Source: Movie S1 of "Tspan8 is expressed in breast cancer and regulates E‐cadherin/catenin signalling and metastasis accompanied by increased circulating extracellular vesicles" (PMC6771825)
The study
The authors stably express Tspan8 in MTPa, a Tspan8-negative rat breast cancer cell line, and compare these cells with parental and empty-vector (pcDNA3) cells in tests of adhesion, growth, migration and metastasis.

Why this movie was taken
It is the Tspan8-negative control in a scratch assay; a companion movie shows MTPa-Tspan8 cells. A confluent culture was scraped to make a cell-free 'wound' and filmed by time-lapse microscopy. The caption says MTPa cells; the figure legend names MTPa-pcDNA3, so whether they are parental or empty-vector cells is unsure. Single panel, greyscale transmitted light, no fluorescent marker. The yellow stamp gives date and clock time, from 3/4/2011 6:10:30 PM to 3/5/2011 12:10:45 (AM/PM not visible; if PM, 18 h in 55 frames, about 20 min apart). The paper states 24 h of observation. No scale bar in the frames.

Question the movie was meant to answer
How do cells lacking Tspan8 behave at the edges of a scratch wound, individually and as a sheet, and does the cell-free area change over time?

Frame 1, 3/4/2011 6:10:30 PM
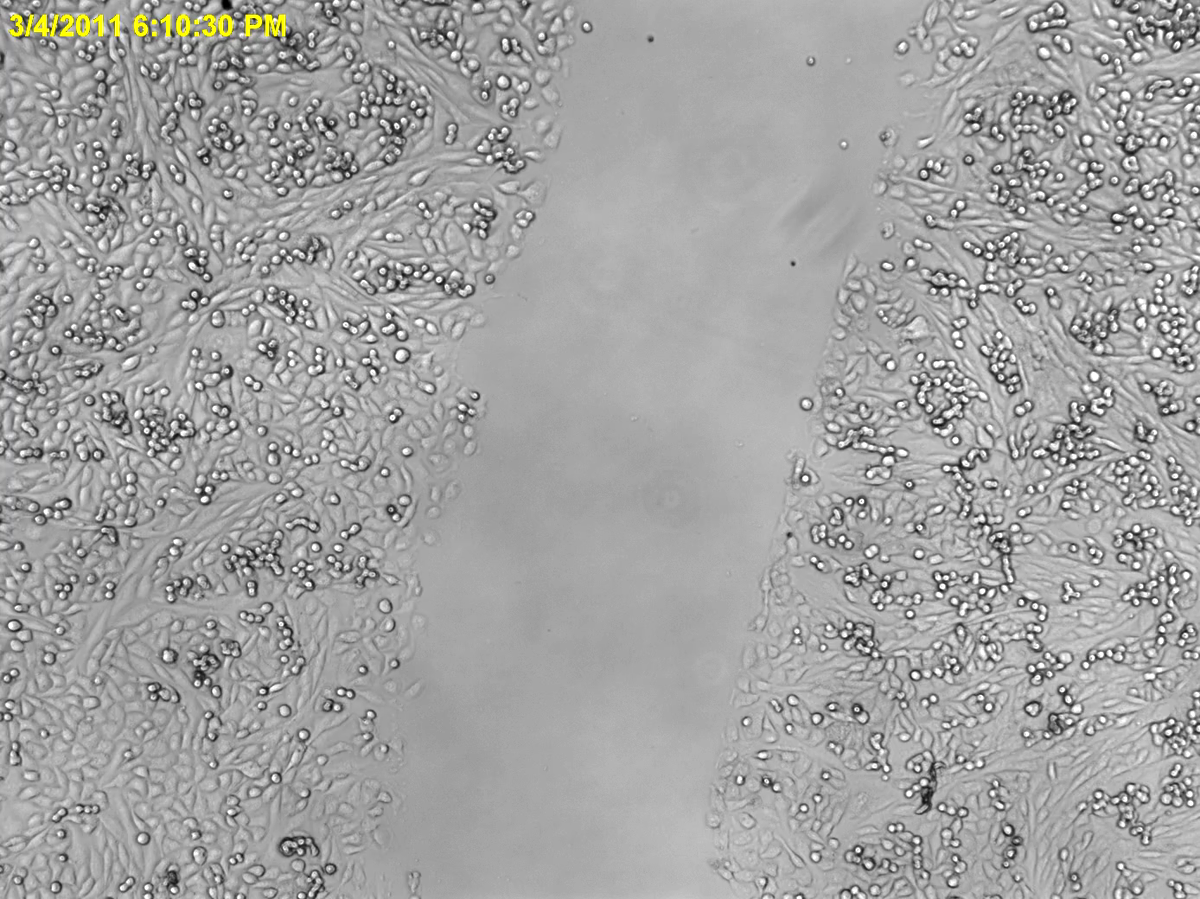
These rat breast carcinoma cells have just lost their neighbours along a scraped strip, and the test is how they use that free edge without Tspan8. Tetraspanins organise integrins and other adhesion partners in the membrane, so their presence or absence can alter how a cell grips the substrate and its neighbours. In wounded cultures generally, cells at a free edge polarise, push out actin-driven lamellipodia, anchor them through integrins and crawl. Where cell-cell junctions hold, followers are drawn along as a sheet; where they are weak, cells leave singly.

At this moment the response has barely begun, if at all. The strip is almost empty apart from a few rounded cells or fragments, and most border cells are small and flat, without broad lamellipodia that I can resolve. Behind them the monolayer is dense and mixed: polygonal cells form pavement-like patches, while elongated cells align in bundles, suggesting they keep some mesenchymal character. Many round, refractile cells sit singly or in clusters on this layer. They are probably a mix of loosely attached, dividing and dying cells, which one unlabelled frame cannot separate. Some border cells already look only loosely joined, so whether they advance together or individually is open.

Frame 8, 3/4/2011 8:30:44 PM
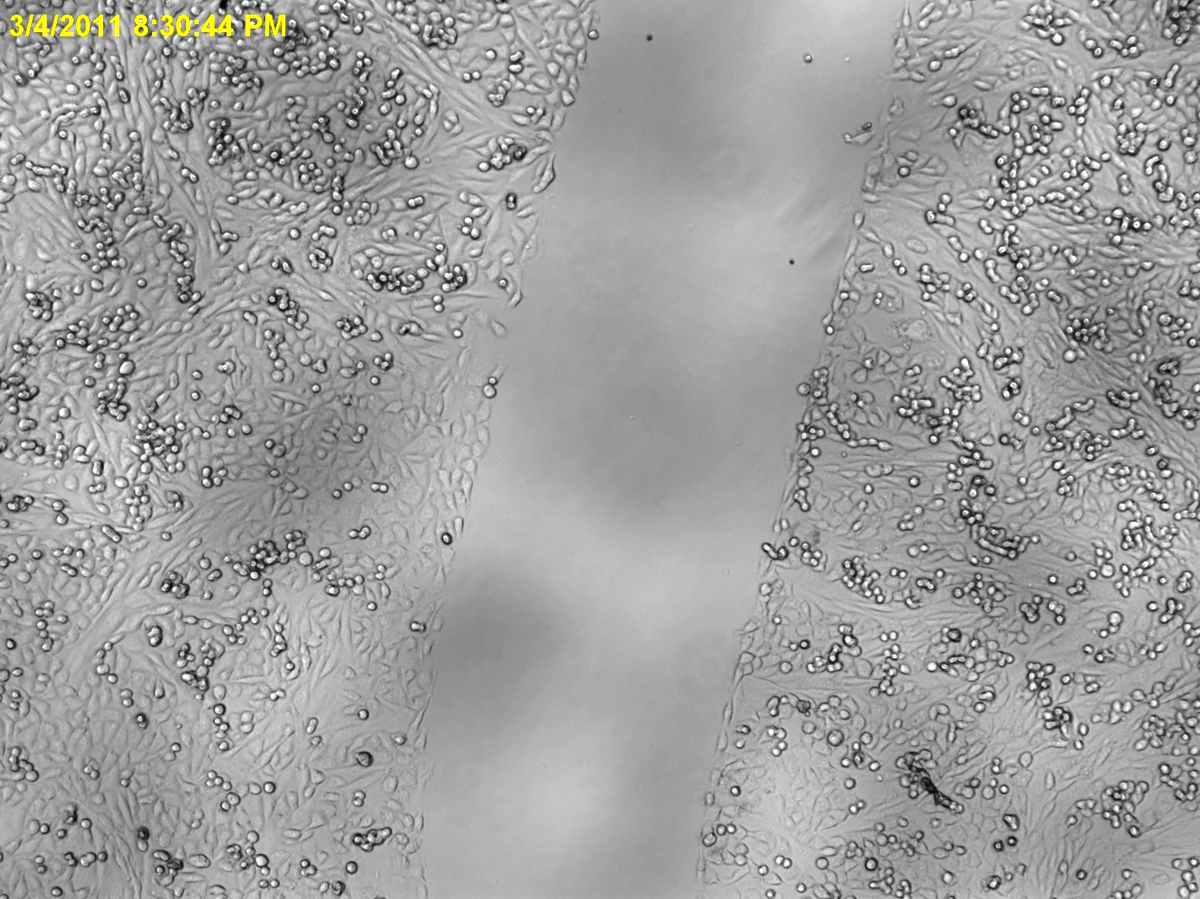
The border cells have closed ranks before making much headway, so the first response looks like a cohesive sheet edge. On the wound's left flank, scattered, loosely joined cells have been taken into a nearly continuous margin. It straightens mostly within the first 80 minutes or so and has advanced by about a cell width or slightly more. The right flank moves only about half a cell width, but it tightens too: its ragged upper part fills in, and thin cells line up along most of the edge. Nearly nine tenths of the gap is still open.

Many front cells now lie elongated along the margin rather than pointing into the gap, and I resolve no broad lamellipodia. Contractile actin linked through cell-cell junctions can produce such an edge in epithelia; here that is a guess, and spreading cells re-establishing contacts could do the same. No clear stream of single cells enters the strip, which weakens the earlier hint that the loosely joined border cells would leave singly.

Behind the edge the sheet is proliferating. Single cells become large, smooth and round, are replaced 20 minutes later by two smaller cells on the same spot, and these flatten again, as at about 7:10 to 7:30 PM and again at about 8:10 to 8:30 PM. That is the course of mitotic rounding and daughter respreading, so some of the round cells are dividing ones. The rest shift and regroup on the monolayer and neither spread en masse nor visibly fill the wound.

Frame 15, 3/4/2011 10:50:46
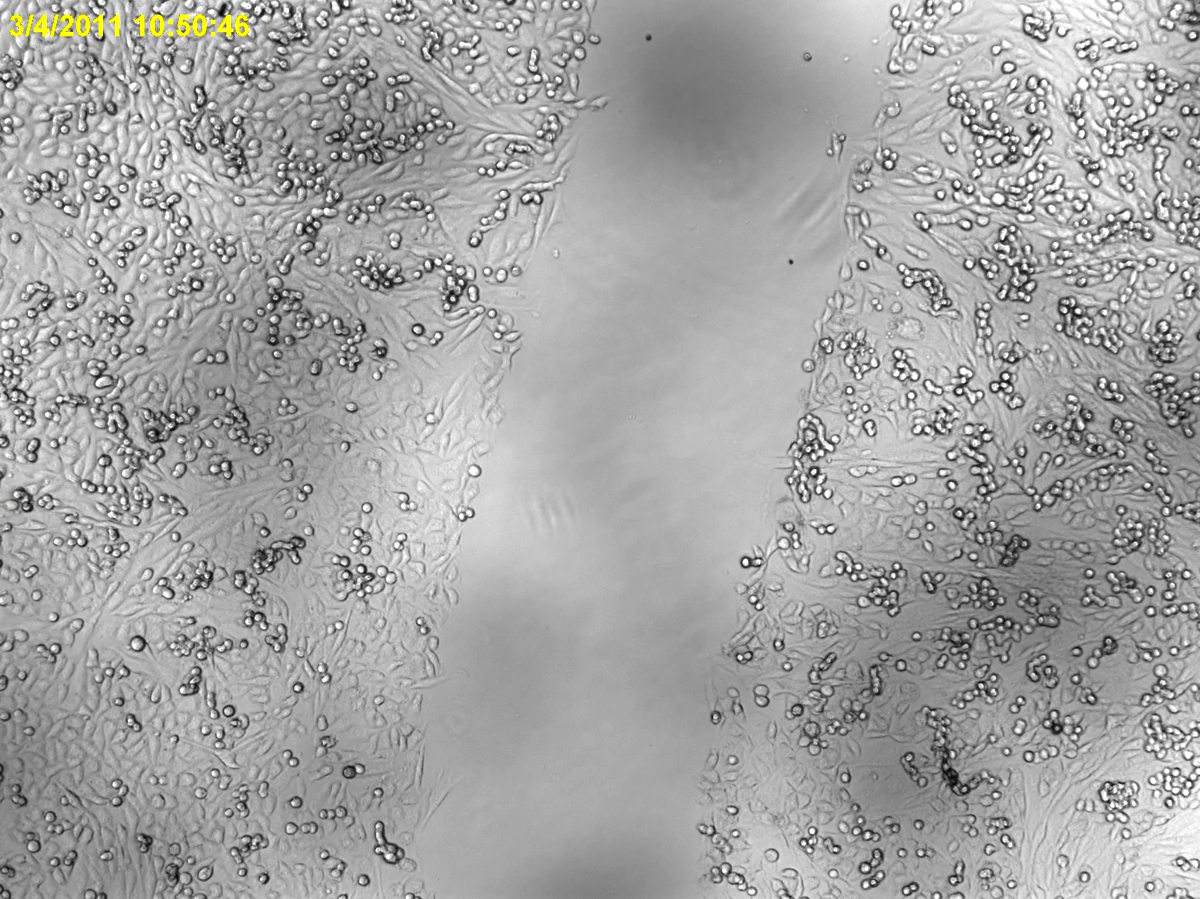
The sheet edge is loosening in places: instead of advancing as one straight front, each margin now sends out a few cells at different points. On the upper right flank and halfway down it, small groups project a cell length or so into the gap. On the left flank, a few border cells and thin processes now point inward while others still lie along the edge. This weakens the idea of a continuous contractile margin holding the whole front. More likely, some cells gain traction on the substrate while neighbours tether them, since nearly all stay attached to the sheet.

Elongated cells just behind the upper right edge now fan toward the wound, so followers may be aligning with local pulling. Net progress is still small, about a cell width or two where it occurs, and the gap stays wide open.

Round cells keep regrouping into tighter clusters, one heaped at the right margin, suggesting they stick to each other more readily than they spread.

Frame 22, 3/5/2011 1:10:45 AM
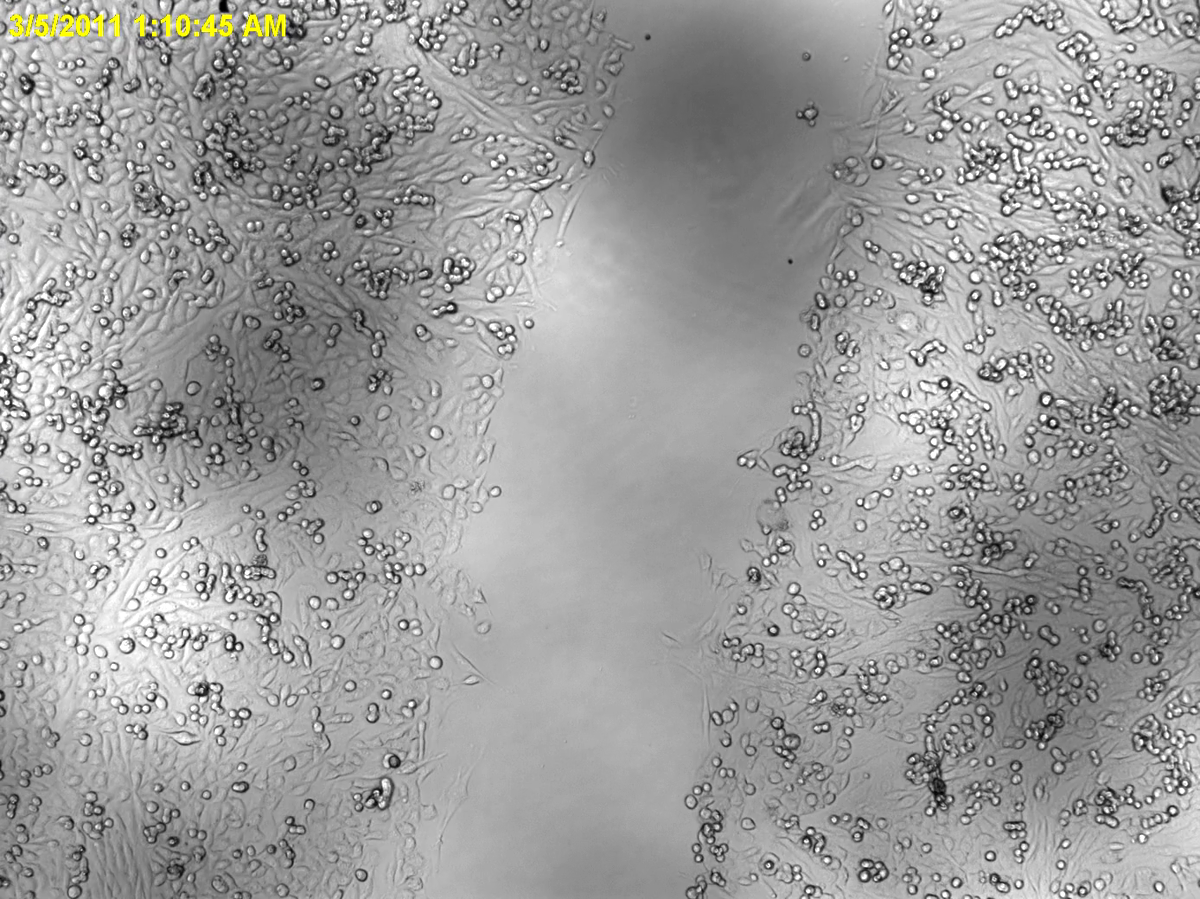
The margins keep advancing unevenly, and some front cells now look only thinly tied to their neighbours. On the lower left flank, spindle and triangular cells reach about a cell length beyond the sheet, at least one with a pointed process into the gap. Opposite them, slender cells extend similarly. This pattern suggests mesenchymal-style crawling, with narrow protrusions gaining traction while contacts behind stretch or release, so the tethering I stressed earlier may be weaker here. Elsewhere the edge moves less, and about 70% of the gap remains.

Beside the heaped cluster on the right margin, a flat leader has crawled into the gap; a large round cell then sits at that tip for about 40 minutes, and two smaller cells now lie there. The leader probably divided at the front. Single cells within the sheets also round up, split into doublets and flatten, so migration and proliferation run together. Near the upper right edge a small rounded group has separated into the strip; with no visible spreading, passive drift is as likely as migration.

A granular, collapsed remnant has appeared in the left sheet, probably a dying cell, though apoptosis and lysis cannot be distinguished here. The swollen pale body with dark granules at the right margin is not a new death: it has been there since the first hour and is being carried inward with the sheet.

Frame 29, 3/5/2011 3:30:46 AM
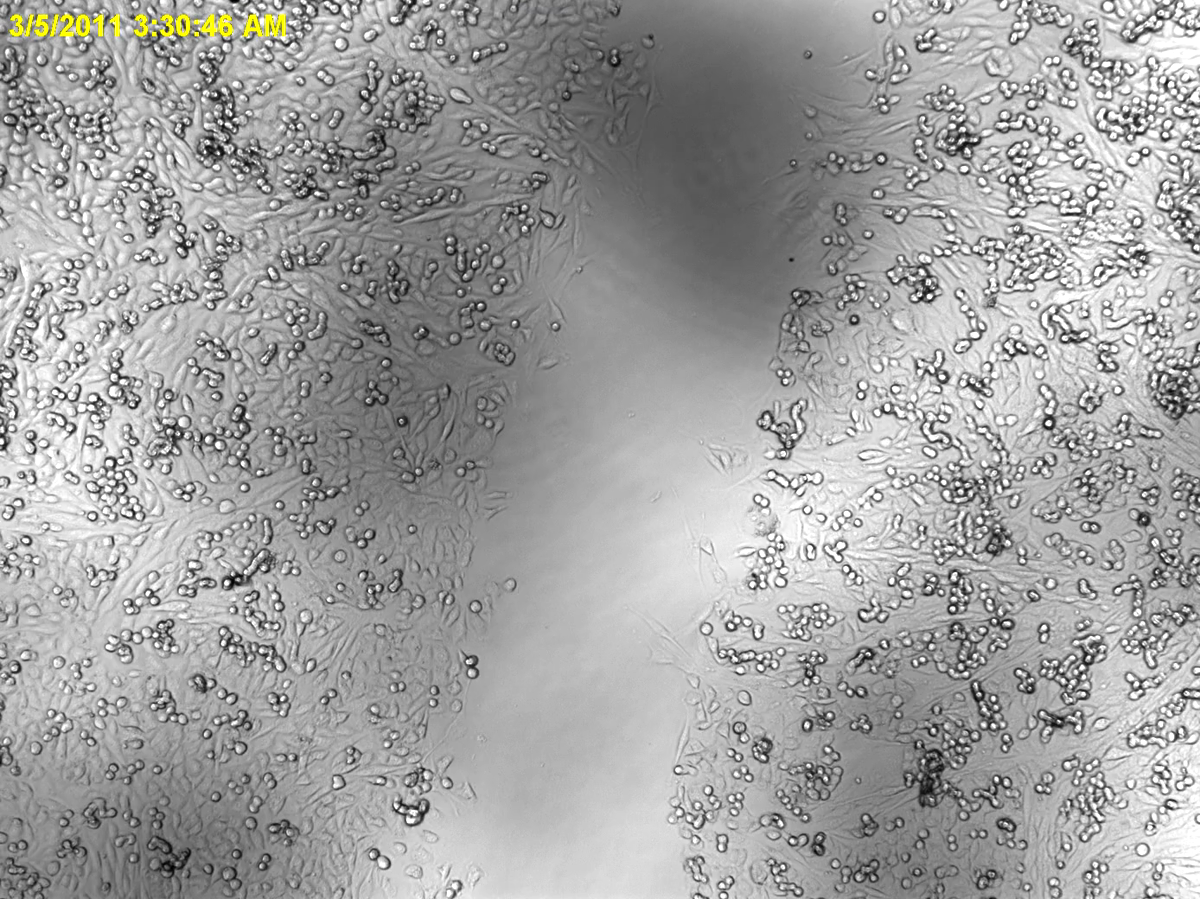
The flat cells, not the round ones, are now clearly driving the advance. On the right flank, triangular and spindle cells emerge past the heaped cluster and reach one to two cell lengths into the strip, while the cluster itself shifts only about a cell width and stays near the old margin. The flat cells probably crawl beneath or around it, using traction that the weakly attached round cells lack.

On the upper left flank, elongated cells extend into the gap in a loose fan. Some spindle cells there lengthen, shorten and reorient between frames, as expected if front protrusion and rear release are poorly synchronised. Most leaders stay close to neighbours, so this resembles a loose mesenchymal-type front rather than a tight sheet or wholesale dispersal. A small body ahead of the right flank may be a detached cell.

About 60% of the starting gap remains. Both margins are translocating, so migration explains most of this, but division contributes cells at the edge: on the lower left margin a large round cell is replaced by two smaller ones at about 1:30 AM. These daughters do not flatten promptly. They appear to stay rounded for about two hours while moving outward with the margin, so delayed respreading after division is probably one source of the round cells. Deeper in the right sheet, another cell rounds, splits and has flat cells in its place within about 40 minutes.

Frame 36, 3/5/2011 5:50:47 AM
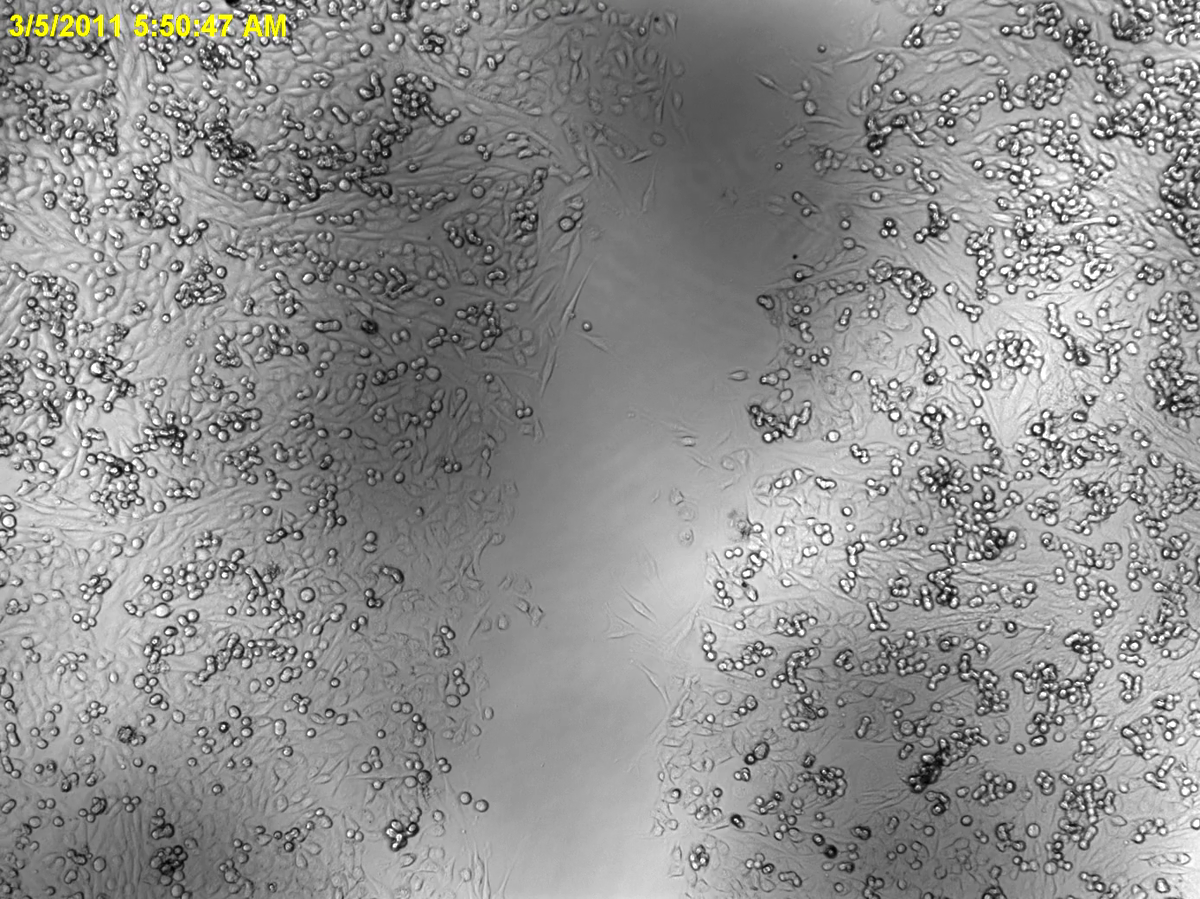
Individual crawling now contributes more clearly: several flat cells lie in the gap with no visible contact with the sheet. A few sit ahead of the right flank beyond the heaped cluster, which has hardly moved, and others lie just off the lower left edge. This strengthens the idea that contacts stretch and then release, although thin tethers could escape this contrast. In the lower left leading group a round cell becomes a doublet at about 3:50 AM and only flat cells remain 20 minutes later, so a cell at the front probably divided and its daughters rejoined the crawling.

Dispersal is only partial. The upper left flank still moves as a loose group into the strip, and just below it spindle cells line up nose to tail, obliquely along the margin. They probably guide one another by contact as well as responding to free space. With spindle cells entering from the right too, the gap narrows most near the top, but nowhere closes; a little under half of its area is left.

The swollen body at the right margin has shrunk to a darker, granular remnant. It had been swollen since the start of filming, so this does not time a death. A second body, deep in the left sheet, does behave like a dying cell: it ballooned over about an hour, turned granular and crumpled. Swelling before collapse favours lysis there, possibly secondary to apoptosis.

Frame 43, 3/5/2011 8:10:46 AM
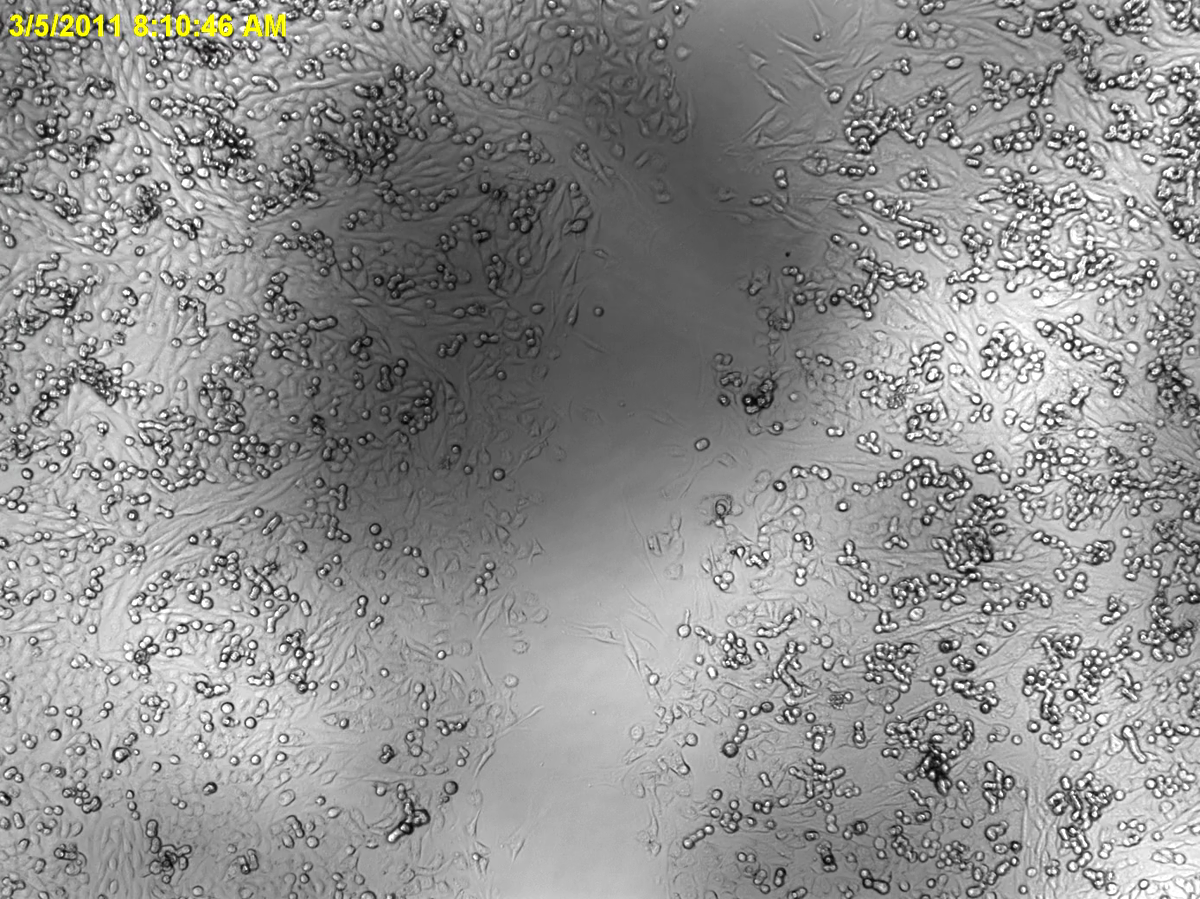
Both fronts are still crawling inward, and the gap, now about a third of its starting area, is narrowest near the top, where the upper left group faces spindle cells angling in from the right flank. Halfway down the left flank, flat cells have moved in by about a cell length or more as a loose, gappy layer. Followers are therefore filling in behind the leaders, probably as cells spread into freed space.

Detachment is not a one-way exit. The isolated cells ahead of the right flank shifted, one briefly extending a long thin process, and now form a small loose group. The nose-to-tail spindle cells on the left have largely broken alignment, so any contact guidance there was temporary.

I earlier called the heaped cluster nearly stationary; it has now moved inward by about a cell length, probably carried on crawling flat cells. In the gap nearby, an isolated flat cell has rounded up in place and has stayed round for about 40 minutes. Mitotic rounding is the likeliest reading, because cells elsewhere in the sheets keep rounding and splitting, but this one has not yet divided.

The dark remnant at the right margin is swelling again into a thin-walled ring. Its shrinkage was therefore reversible, which fits a vacuole or blister filling and emptying better than a finished collapse.

